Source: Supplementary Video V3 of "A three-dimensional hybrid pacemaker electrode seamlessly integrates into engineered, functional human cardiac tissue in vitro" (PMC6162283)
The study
The authors make a porous, electrically conductive carbon fibre scaffold by electrospinning and high-temperature treatment, seed it with human cells to make a tissue-electrode hybrid, and test it as an alternative to flat metal pacemaker electrodes.

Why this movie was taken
It belongs to the description of the hybrid electrode. Heart muscle cells derived from human induced pluripotent stem cells (line IMR 90-4), human mesenchymal stem cells and human dermal fibroblasts were mixed 1.5/1/0.5 and seeded on the scaffold, clamped in a holder with about 1.1 cm² culture area, and cultured for up to 4 weeks without electrical stimulation. No fluorescent marker is described for this movie; it is a single colour view in a round field with black corners. Frame interval, scale, exact culture age and imaging instrument are not given. The caption gives only the video number; a companion video (V4) shows a heart patch on decellularized pig intestine, and the frames carry no label to tell them apart.

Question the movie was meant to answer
Does the cell-seeded scaffold move on its own, and if so, where, how often and how uniformly across the field?

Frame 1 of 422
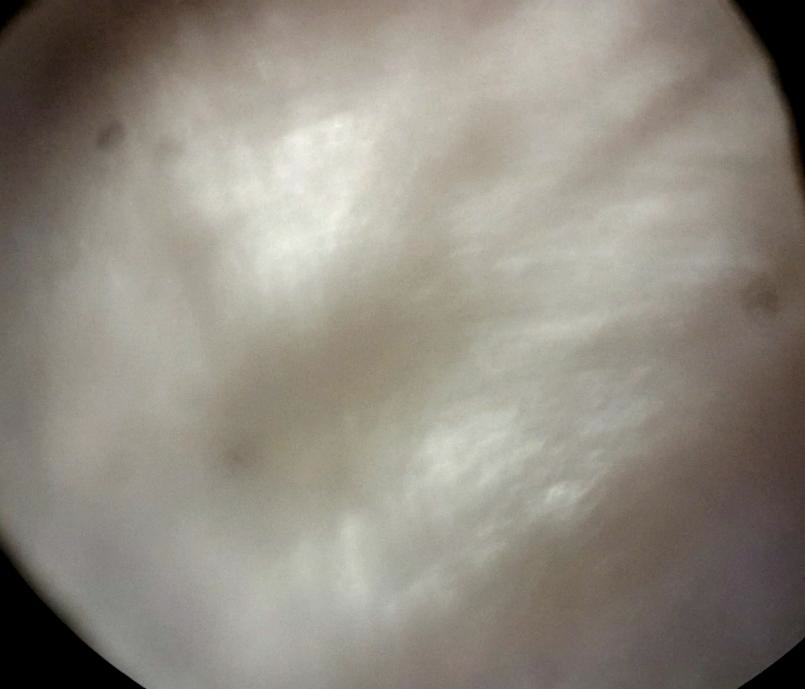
The tissue is a human heart construct with no nerve supply and no external pacing, so any beat has to start within its own cells. Cardiomyocytes derived from induced pluripotent stem cells are the contractile part. In other cultures, these immature cells fire spontaneously, largely because weak inward-rectifier current leaves the resting membrane depolarised (PMC10105952), helped by pacemaker current and calcium cycling; each action potential admits calcium, releases more from the sarcoplasmic reticulum and shortens the sarcomeres. Gap junctions can carry the impulse from cell to cell, so a well-connected sheet twitches as one and a poorly connected one beats in separate patches. Fibroblasts and mesenchymal stem cells lay down and tighten matrix, which transmits force but can also slow conduction (PMC4637154). The movie asks whether that force is enough to move the clamped scaffold.

At this moment the construct shows a pale, opaque surface with a smoother hollow in the middle and fine, roughly parallel folds fanning out to one side. The folds suggest a sheet under directional tension, probably from matrix compaction, clamping or both. Bare carbon fibre would be black, so if this is the scaffold, tissue covers it thickly. The companion file labelled as the intestinal patch shows a different specimen with branching, vessel-like tracks, which favours the scaffold here without proving it. Individual cells are not resolved, and one still frame cannot show whether the tissue is contracted, relaxed or quiescent.

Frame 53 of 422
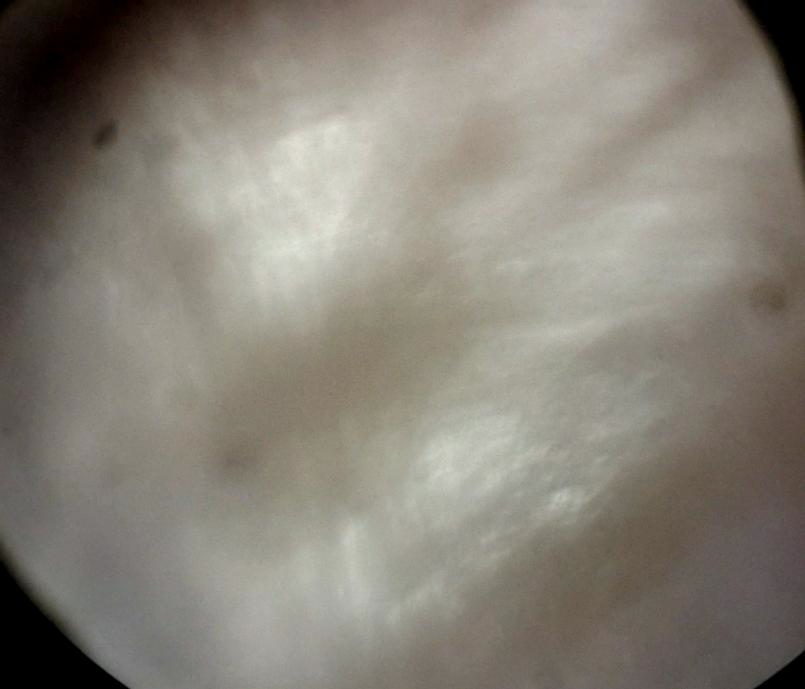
The construct beats rhythmically without pacing, as expected if its cardiomyocytes fire, release calcium and shorten on their own. The movie opens in mid-stroke: the first excursion peaks near frame 3 and is over by about 12, and two more begin near 23 and 46 and peak near 28 and 50. At frame 53 the tissue is on its way back. The starts are about 23 frames apart. Each outward movement takes about three frames and the recovery takes longer, with the tissue resting for several frames between beats, so the displaced position is probably contraction and the returned one diastole. Engineered human heart tissues likewise reach peak faster than they relax, about 170 against 240 ms (PMC10828555).

The ridge below the hollow swings about 3% of the field toward the fan of folds, and the glint beside it nearly as far. The far folds move less, about 2%, so the tissue between ridge and folds shortens by about 2% along its line of travel. A patch carried rigidly by the dish or view would keep its internal distances, so this points to real contraction. Dark specks that seem fixed in the view move about 1% or less until frame 45; after that the view itself slowly enlarges by 1–2%, inflating the last excursion. All regions move together, which fits a shared beat through gap junctions, although passive pulling from one active patch would look similar. Without a frame interval, no rate follows.

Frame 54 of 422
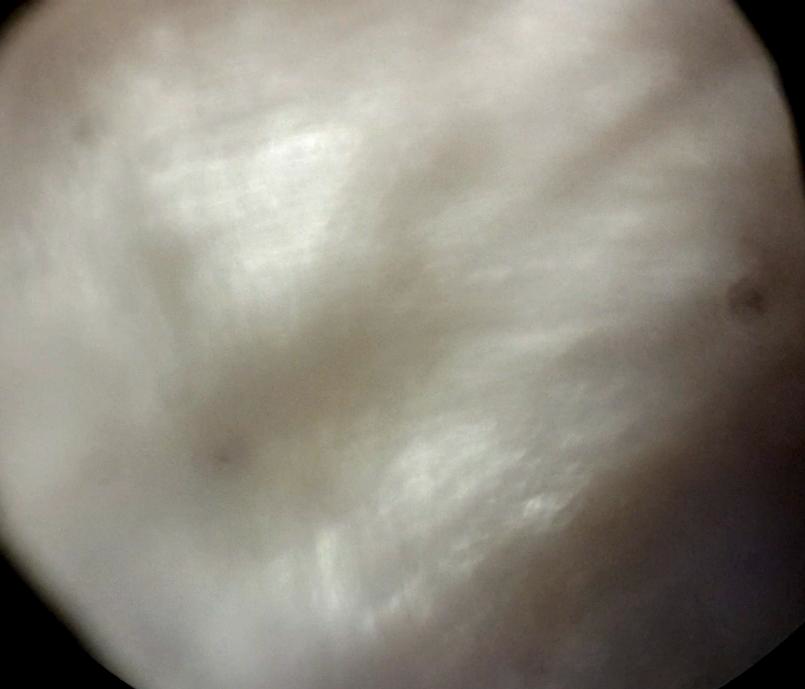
The construct is almost back at rest, but the last part of its relaxation is probably missing from the recording. The tissue was still about halfway out at frame 53; one frame later the ridge has jumped about 3% of the field and sits close to its resting position. In the preceding beats the same stage of recovery took three or four frames, and cardiomyocytes clearing calcium could not suddenly relax several times faster.

The specks also jump by roughly 1–3%, the slight enlargement of the view disappears, and the light swings from one side of the field to the other. A brief gap in the recording, during which the view and lighting were disturbed, would explain all of these together. Most of this step is therefore not muscle shortening or recoil.

The tissue beside the hollow shows its fine parallel texture, as it did at rest between the earlier beats, and the new light probably makes it clearer; the matrix has not remodelled in a single frame. The earlier evidence for spontaneous beating still stands, since those excursions repeated while the specks barely moved.

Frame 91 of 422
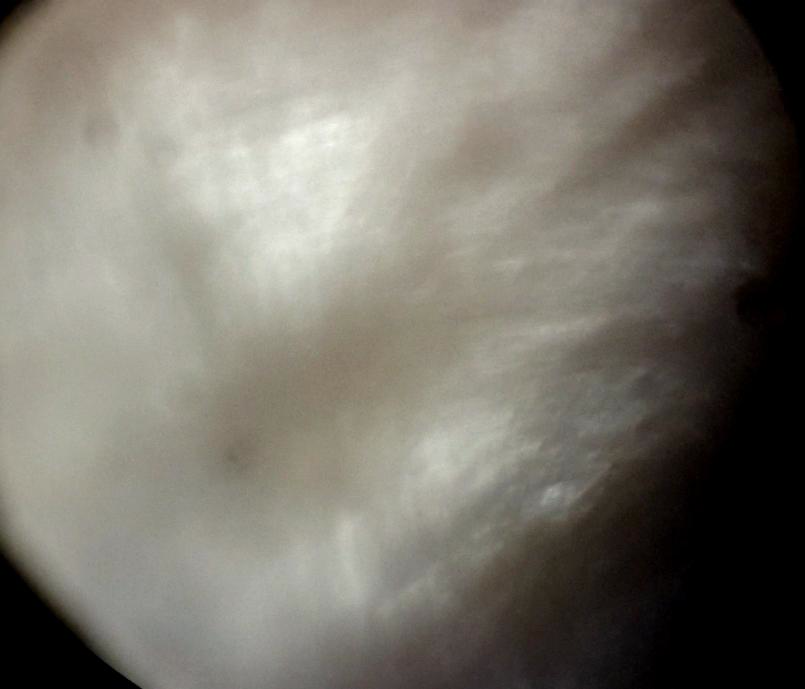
The construct completes one spontaneous beat, rests and begins another, as expected if its cardiomyocytes fire, take up the released calcium and relax between action potentials. The ridge and glint rest near frames 60–65, move out within about three frames to a peak at 70, are about halfway back by 74 and are at rest from 77 to 87. They then start out again near 89 and are close to fully displaced now, so this second beat has not recovered. The outward stroke is again quicker than the return, which supports the displaced state as contraction.

The ridge travels about 3% of the field and the glint nearly as far, while the folds move less, so the tissue between them shortens again as in the first beats. The two starts are about 23 frames apart, matching the earlier spacing. The beat at 67–70 comes only about 19 frames after the one before it, but the interruption at 53–54 accounts for that: about four frames, possibly with whole cycles as well, were probably lost. There is no sign of an extra or premature beat.

The far side dims over this stretch and is dark at 73 and now, but it is already darkening while the tissue rests, and the specks move far less than the tissue.

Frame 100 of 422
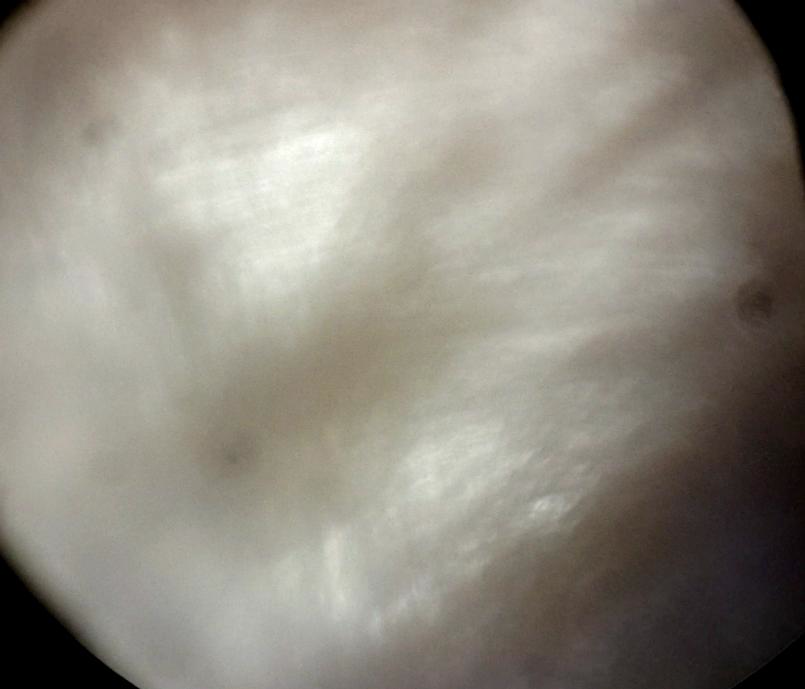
The construct finishes shortening and then relaxes: its cardiomyocytes are probably returning calcium to the sarcoplasmic reticulum, crossbridges are letting go and stretched matrix is recoiling. The tissue reaches its farthest point at about frame 93, is halfway back by 97 and nearly at rest now. The recovery, about five frames, is again slower than the three-frame outward stroke, the asymmetry expected of a muscle twitch.

The ridge below the hollow, the bright glint and the fanning folds reverse together, shifting by roughly 2–3% of the field, with the ridge moving most and the far folds least. The distance between them lengthens back as they return, which fits a sheet relaxing along its line of travel. A coupled sheet would move this way, but passive traction on part of it could contribute.

The far side brightens strongly between 97 and 99, but the tissue had already come about halfway back while that side was still dark, so the light does not drive the movement. The fine striping on the upper tissue returns as the tissue does.

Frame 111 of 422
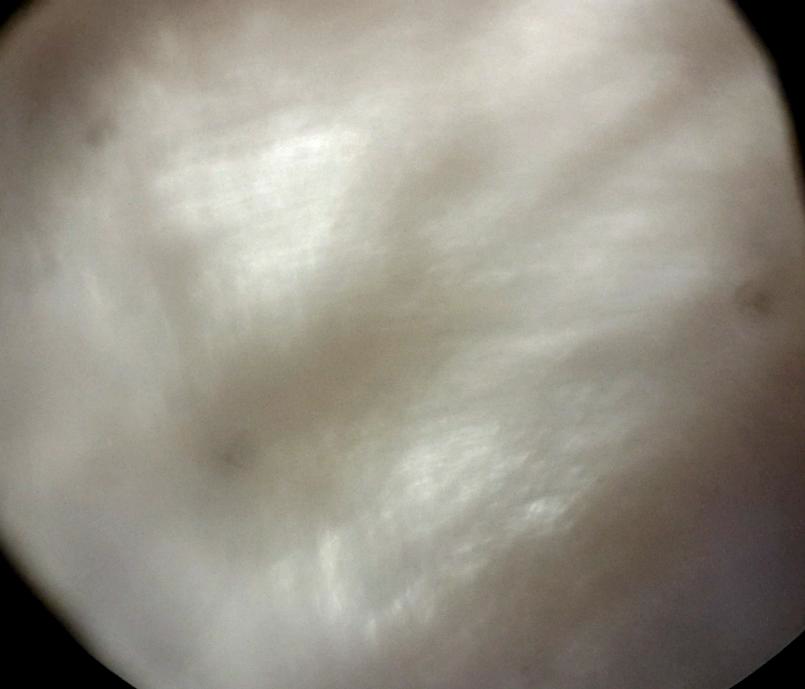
The construct stays almost still after its return, with no new beat visible. This is the diastole-like pause: cytosolic calcium would be low, few crossbridges attached, and the matrix and clamp would set the shape. In other cultures of such immature cardiomyocytes, pacemaker current and sodium-calcium exchange slowly bring the membrane back toward threshold during this phase. The ridge below the hollow, the glint and the folds shift by about 1% of the field or less, similar to the drift of the specks. An excursion like the last one, which spanned about 11 frames, would have been caught. The pause fits the spacing of about 23 frames, since the last start was near frame 89 and the next would be due just after this frame.

The far side brightens steadily while the tissue hardly moves, so a change of light does not by itself produce an apparent excursion; that strengthens the case for spontaneous contraction. The slight softening of the fan of folds is probably focus, not slackening.

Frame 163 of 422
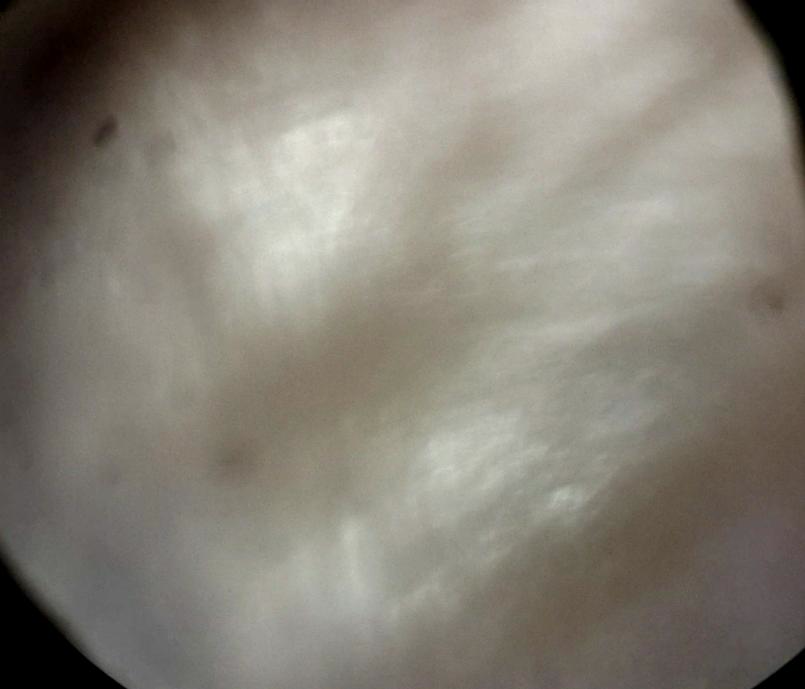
The pause ends and the construct makes two more complete beats and starts a third, consistent with its cardiomyocytes firing repeatedly without pacing. The ridge and glint start out near frame 112 and peak at about 117, are back by 128, start again at 136 and peak near 140, are back by about 150, then start out near 161 and are almost fully displaced now. The starts are about 24 frames apart, close to the earlier spacing, so the rhythm is steady. The specks move about 1% or less in the first two beats, and the ridge again moves farther than the folds, so the tissue is deforming as it contracts.

The upper tissue also changes with position: its fine striping is clear in the returned state and fades when displaced, most strongly now. Its recurrence suggests the surface may tilt or change height as the muscle pulls and the matrix recoils.

Side darkening does not follow position consistently, being present at 154 although the tissue is nearly back. From about 155 the view slowly enlarges by a few percent, as it did before frame 53, spreading the specks apart. That enlargement adds to the current excursion, so its larger size does not mean a stronger contraction.

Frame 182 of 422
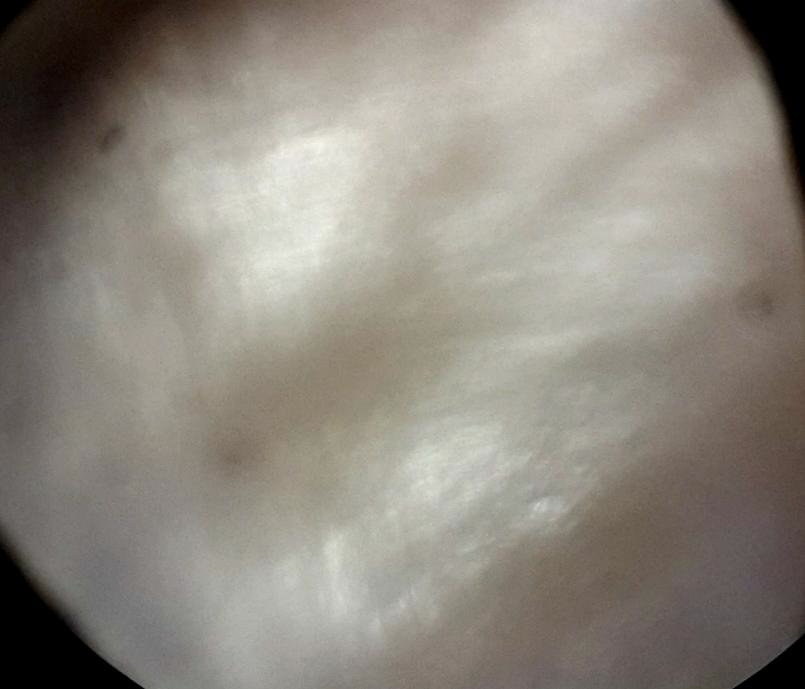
The construct completes another return and then rests, as expected if its cardiomyocytes clear calcium and release crossbridges while stretched matrix recoils. The ridge and glint peak near frame 165, are about halfway back at 169 and have returned by about 172, covering 2–3% of the field. The slight enlargement of the view is fading over the same frames, so the exact speed of this recovery is uncertain. The beat nevertheless lasts about as long as the earlier ones, so the cycle has a repeatable time course.

The speck beside the hollow barely shifts, which favours real tissue movement there. Ridge, glint and folds travel in roughly the same direction, but not equally: displacement is largest at the ridge and falls toward the fan of folds. No contracting focus is visible, yet the sheet is not simply carried as a rigid piece, because the tissue between ridge and folds shortens with each beat and lengthens again afterward.

From 173 to 182 the tissue stays nearly still apart from slight drift, another diastole-like pause. The upper striping sharpens with the return, supporting its link to position.

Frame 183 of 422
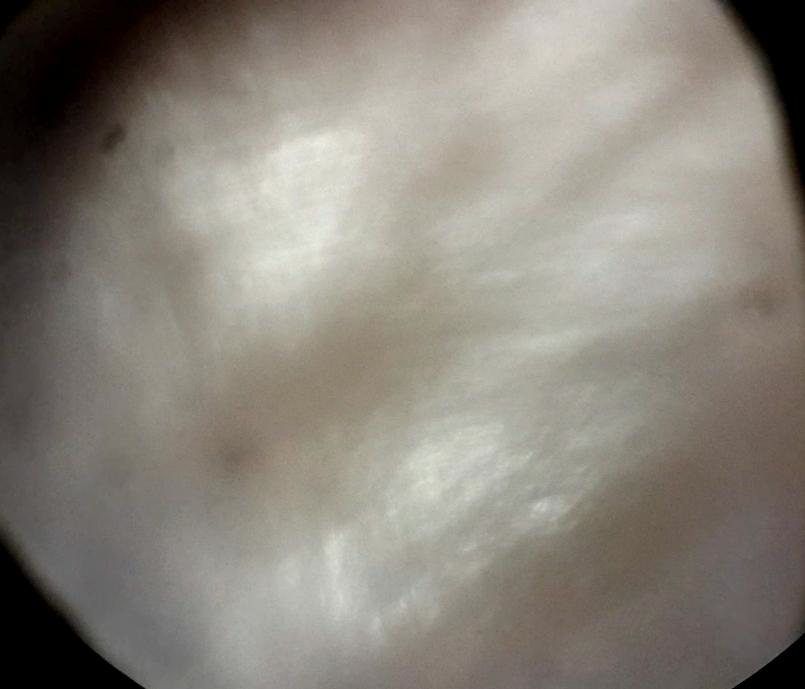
The construct remains in its pause, with no new beat visible: the ridge, glint and folds hold the returned position to within about 0.5% of the field, no more than the specks shift. In this diastole-like state its cardiomyocytes are probably still between action potentials, with calcium low and the matrix and clamp setting the shape. One frame could catch only the very start of a beat. The last one began near frame 161, so by the steady spacing of 23–24 frames the next is due about now.

The main change is deeper shading along the far side beside the upper tissue, probably from a slight change in lighting or viewing angle. Because the tissue stays put, such shading alone does not produce the 2–3% excursions, which favours real movement in those episodes. The upper striping also softens slightly without displacement, so lighting or focus can alter it too, and striping alone is not a reliable sign of a beat.

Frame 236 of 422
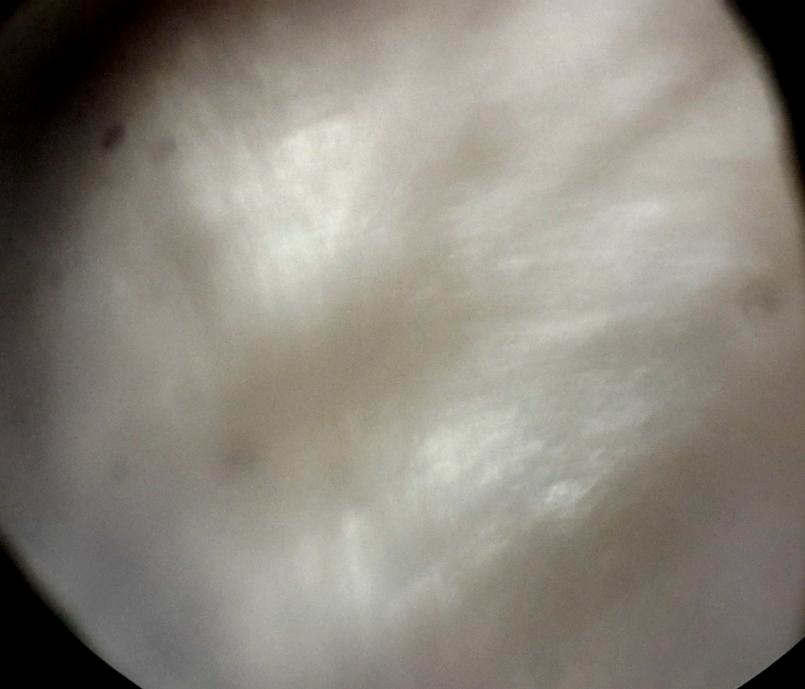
The construct makes three more unpaced beats after the pause, consistent with its cardiomyocytes cycling through firing, calcium release and recovery. The ridge and glint peak near frames 188, 212 and 235, each time by about 3% of the field, and are back at rest between them, for instance at 201 and 227; they are close to their farthest point now. The starts are about 23–24 frames apart and the excursions are nearly equal in size, so neither rhythm nor contraction strength changes visibly.

This is cleaner evidence for real tissue movement than the excursion at 163: the view no longer enlarges, the specks stay within about 1%, and the far-side shading is as dark at 227, when the tissue is back, as at 209. The ridge again travels farther than the folds in roughly the same direction, so the sheet shortens along its line of travel while staying connected. The upper striping is clearer at 201 and 218 and faded at 209 and now, supporting its link to position, probably through surface tilt or height, although light also affects it.

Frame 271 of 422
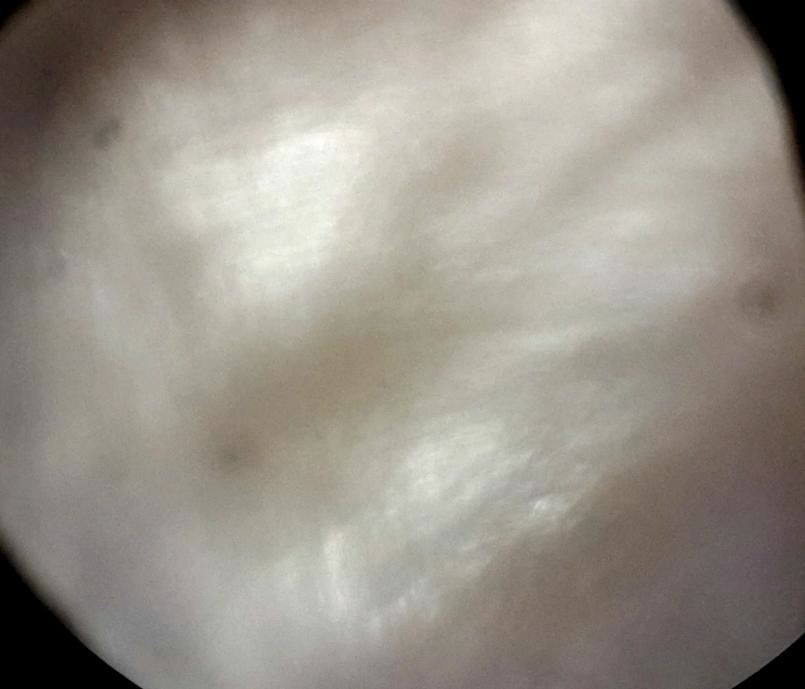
The construct recovers, rests, makes one brief unpaced excursion and recovers again, as expected if its cardiomyocytes fire once and then clear calcium. The ridge and glint are back by frame 242 and hold to 253, start out within the next frame or two, peak near 258 by about 3% of the field, and are nearly back at 265 and at rest now. The peaks near 235 and 258 lie 23 frames apart, as before.

The excursion comes and goes within about 12 frames, close to the length of the rest that precedes it, but its outward stroke takes about three frames and its recovery about six. That asymmetry, repeated beat after beat, supports the displaced state as shortening and the returned state as diastole; recordings with known load would be needed to confirm it.

The far side is darkest at 248 and brightest now, both with the tissue returned, and the specks stay within about 1%. Lighting therefore does not drive the excursions, though slight parallax remains possible. The upper striping is again weaker when displaced, probably from surface tilt or height.

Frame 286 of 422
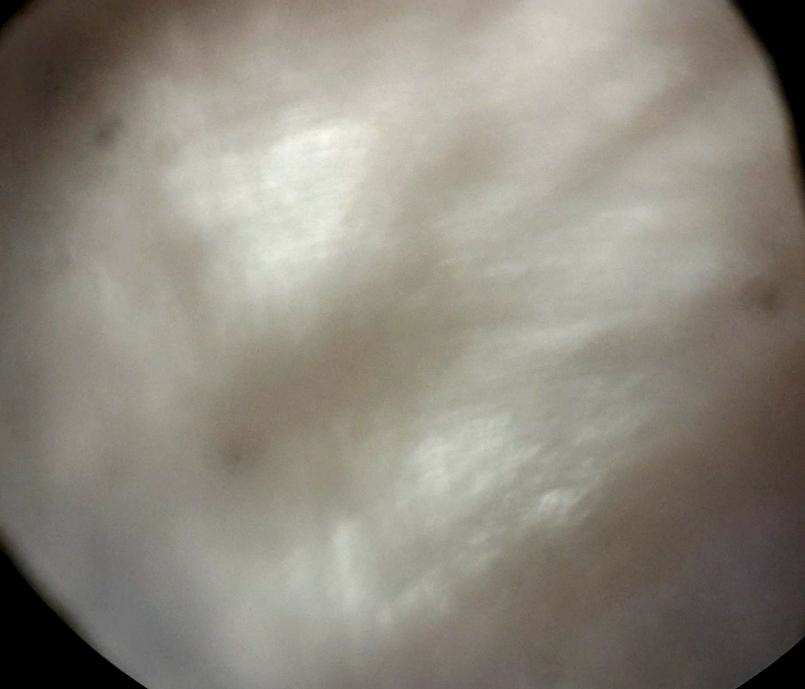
The construct ends its pause with another unpaced excursion, and this one shows the onset: its cardiomyocytes have probably fired nearly together, with calcium release shortening the tissue faster than it can relax. The ridge, glint and folds hold the returned position through frame 276, are displaced by more than 2% of the field at 279, peak near 281 at about 3%, and are about halfway back now. The outward stroke takes about three frames, whereas the recovery is only half complete five frames after the peak. A quick rise and slower recovery is typical of heart muscle twitches and supports the displaced state being contraction.

The start falls about 23 frames after the previous one, again at the steady spacing. Ridge, glint and folds leave rest within half a frame of one another, so no wave of contraction is visible crossing the patch. The upper striping is replaced by a blotchier texture during the excursion and is already returning, consistent with the surface tilting or changing height. The specks drift by up to about 1%, so part of the remaining offset now may be view movement.

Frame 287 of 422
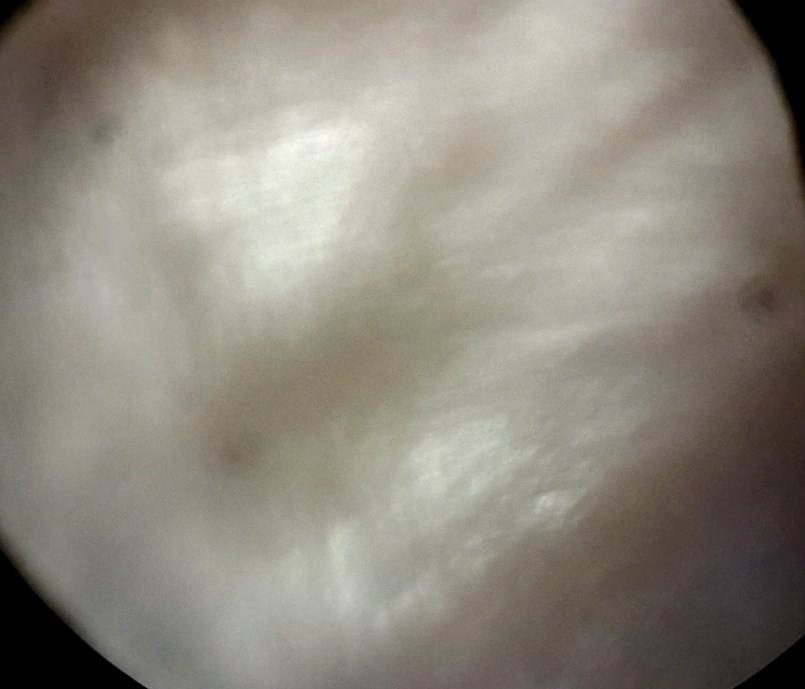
The construct probably continues relaxing from the beat that began around frame 277, its cardiomyocytes still clearing calcium and releasing crossbridges while matrix recoil and the clamp draw the sheet back. The ridge and the glint each move about 0.6% of the field farther toward the returned position, in the same direction, which leaves roughly a fifth of the excursion still to recover. The upper tissue's fine striping remains visible, as it has in earlier recoveries.

The specks shift by about 0.2–0.3% in this frame, less than half as much, so some of the step may be view movement but probably not most of it. The far-side tissue gains contrast as its shading shifts, probably through lighting or focus, since no comparable local displacement accompanies it. Continued recovery six frames after the peak still fits a quick rise and slower relaxation.

